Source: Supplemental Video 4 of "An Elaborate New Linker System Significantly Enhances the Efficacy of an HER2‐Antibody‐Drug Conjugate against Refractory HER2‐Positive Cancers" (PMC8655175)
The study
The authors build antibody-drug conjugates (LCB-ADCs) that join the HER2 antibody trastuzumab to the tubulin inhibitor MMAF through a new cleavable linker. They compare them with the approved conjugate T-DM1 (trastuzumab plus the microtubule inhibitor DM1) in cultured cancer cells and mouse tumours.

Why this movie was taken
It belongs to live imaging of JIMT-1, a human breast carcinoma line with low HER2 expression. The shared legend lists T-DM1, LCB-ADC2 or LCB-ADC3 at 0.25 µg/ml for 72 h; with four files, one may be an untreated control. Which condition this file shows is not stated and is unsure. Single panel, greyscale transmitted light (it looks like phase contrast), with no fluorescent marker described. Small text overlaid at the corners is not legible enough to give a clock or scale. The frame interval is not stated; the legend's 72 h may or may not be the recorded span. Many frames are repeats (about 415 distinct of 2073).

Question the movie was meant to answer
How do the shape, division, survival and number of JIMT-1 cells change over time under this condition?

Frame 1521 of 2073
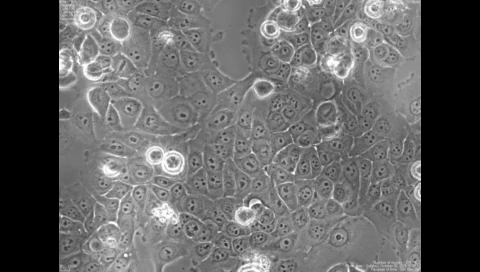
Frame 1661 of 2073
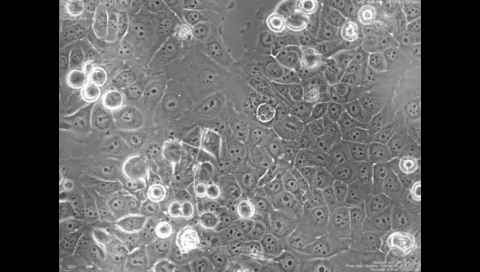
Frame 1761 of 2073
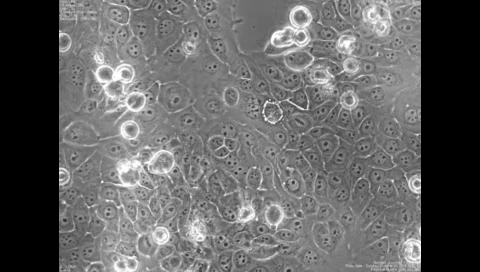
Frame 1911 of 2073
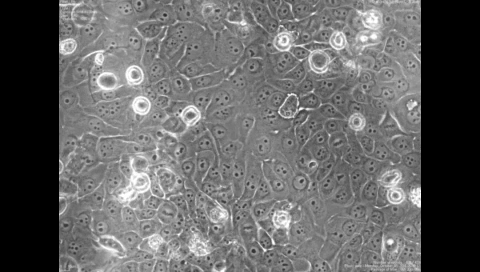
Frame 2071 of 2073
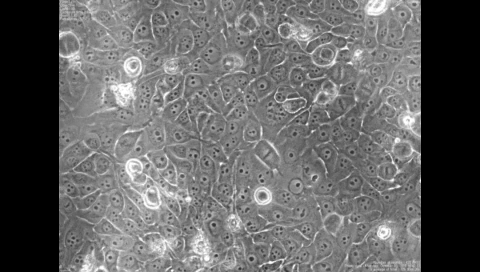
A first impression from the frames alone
One cell divides into three nucleated daughters just after neighbouring cells were visibly deformed. Seen: three touching spheres at 1716 are replaced at 1761 by three flat cells meeting at a Y-shaped border, each with a nucleus. The area held angular, stalked cells near strands at 1657-1661. Known: tripolar spindles arise from extra centrosomes or mild tubulin poisoning. Inference: a tripolar division is well supported. Physical distortion or a previously tetraploid mother are possible contributors, and the timing may be coincidence.

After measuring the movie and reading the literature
One tumour cell divides cleanly into three
In a growing sheet of human breast cancer cells, one single-nucleus cell rounded up and split into three daughters, each with a nucleus, that stayed apart for hours. This is a known accident of cancer-cell division; its cause cannot be told from this one event.

What cannot be tested here: poles, centrosomes and DNA are unlabelled, and the file does not say which treatment it shows. Any cause is therefore unproven.

What is seen is one event. A polygonal JIMT-1 cell begins rounding at frames 1661-1669, is one smooth sphere by 1681-1701, three-lobed at 1705, three touching spheres at 1709-1721, and three flat cells meeting at a Y border by 1741-1761, each with a nucleus. The look-alike, two adjacent mitotic cells, occurs elsewhere in this movie at 1585, but here the neighbours are flat. The three stay separate for at least ~6 hours without visible death or fusion.

The first reader's wording needs a change: the distorted cell was the mother herself, touched by the tip of a refractile strand from about 1629 to 1677. That makes a mechanical cause worth testing. Of three other mitotic cells at the same debris, two were pulled into stalked shapes and still divided in two; the third held its metaphase plate for about 100 minutes and was then lost under debris. So debris may slow mitosis, but an effect on daughter number is not shown, and one event cannot show it.

The mother had one nucleus and did not divide during ~9 hours before rounding, which argues against a recent failed cytokinesis. Two measurements go partly against calling her ordinary. Her radius, 9.1 px, exceeds 9 of 11 cells that divided in two (median 8.6), though it is well short of the ~10.8 px expected for doubled volume. Her ~75 minutes from rounding to splitting exceeds 8 of 11 (median ~50 minutes). Both lie within the bipolar range. Modest or old polyploidy stays open.

Two of three other movies hold candidate three-way splits, both in arrested cultures, neither clean; the other growing culture gave none in this search. The treatment is unknown: this file grows like Video 1, and the paper's JIMT-1 profiles for control and T-DM1 look alike.

The passages, Figs 3-5 and supplement text examined do not report tripolar division. Spontaneous viable tripolar division is already described at about 1-2% in MCF10A, and multi-daughter division at under 1% in unconfined HeLa. What remains new is one label-free example in JIMT-1.

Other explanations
1. Two neighbouring mitotic cells read as one. It does happen here: the three spheres at 1585, (246,76), are two adjacent mitoses. For the target, neighbours are flat at 1681-1701. About 0.03.

2. Mechanical effect of the strand. For: contact and angular shape at mitotic entry; a cell beside the debris keeps its plate from 1605 to 1653, about 100 min, so debris may delay mitosis; lasting confinement raises multi-daughter division in HeLa. Against: she reaches a normal sphere by 1681, and 2 of 3 neighbours at the debris clearly divided in two, the third being unresolved. One event cannot settle it. About 0.15.

3. Polyploid or tetraploid mother. Against: one nucleus for ~9 h; radius 1.06 times the bipolar median (volume ~1.2) where doubling needs ~1.26 in radius, ~10.8 px. For: she is above the median, and birth was not traced. A recent failed cytokinesis is unlikely; modest or old polyploidy stays open. About 0.15.

4. Mild tubulin poisoning by T-DM1. This movie and Video 1 grow, the other two arrest; JIMT-1 G2/M under T-DM1 (22.1-22.3%) is close to control (16.8-24.9%). Both arrested movies hold candidates, which fits a drug role in those. Untestable here without the label. About 0.1.

5. Debris taken for a third daughter. A look-alike exists at 477; excluded here by the third nucleus and later spreading.

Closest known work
Nearest, opened in passages: PMC13325660, spontaneous tripolar mitosis in MCF10A breast cells at ~1-2%, with 99.4% of the cells surviving >24 h or to next mitosis. Same outcome, a viable three-way division. Left as new here: only one label-free example in JIMT-1.

PMC3382600 (opened): HeLa confined to 3-7 µm, up to half of divisions giving more than two daughters, <1% unconfined; viable daughters, some re-fusion. Nearest to the mechanical reading; compression there is imposed and lasting, and our cell rounds fully.

PMC2289843 (opened, passages): multipolar mitoses in tumour lines, near-random chromosome shares, longer metaphase. Our event is also on the slow side; no DNA data here.

PMC3219209 (opened, passages): T-DM1 raises aberrant mitoses and giant multinucleated cells in JIMT-1 xenograft sections; not live tripolar division.

PMC6721694 and PMC3071733 (abstracts only): multipolar division after heat and after chrysotile.

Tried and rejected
A rotated-template search built from the target (frames 1709, 1717, 1757) ran over all distinct decoded frames of four movies. It finds itself at 1.00 by construction, which is not an independent control; next-best scores were 0.69 here and 0.61-0.71 elsewhere, mostly bipolar pairs. Re-viewed and rejected in the main movie: 1585 (two adjacent mitoses), 477 (pair plus debris), 61-85 (bipolar division beside a small sphere) and 221-241 (two pairs). The main movie was also looked over every 20 frames, 1 to 2061; short events could be missed. The first radius fit included poor fits and was repeated with stricter acceptance, which moved the mother from near-median to third largest of 12. Treatment text in the overlay stayed unreadable.

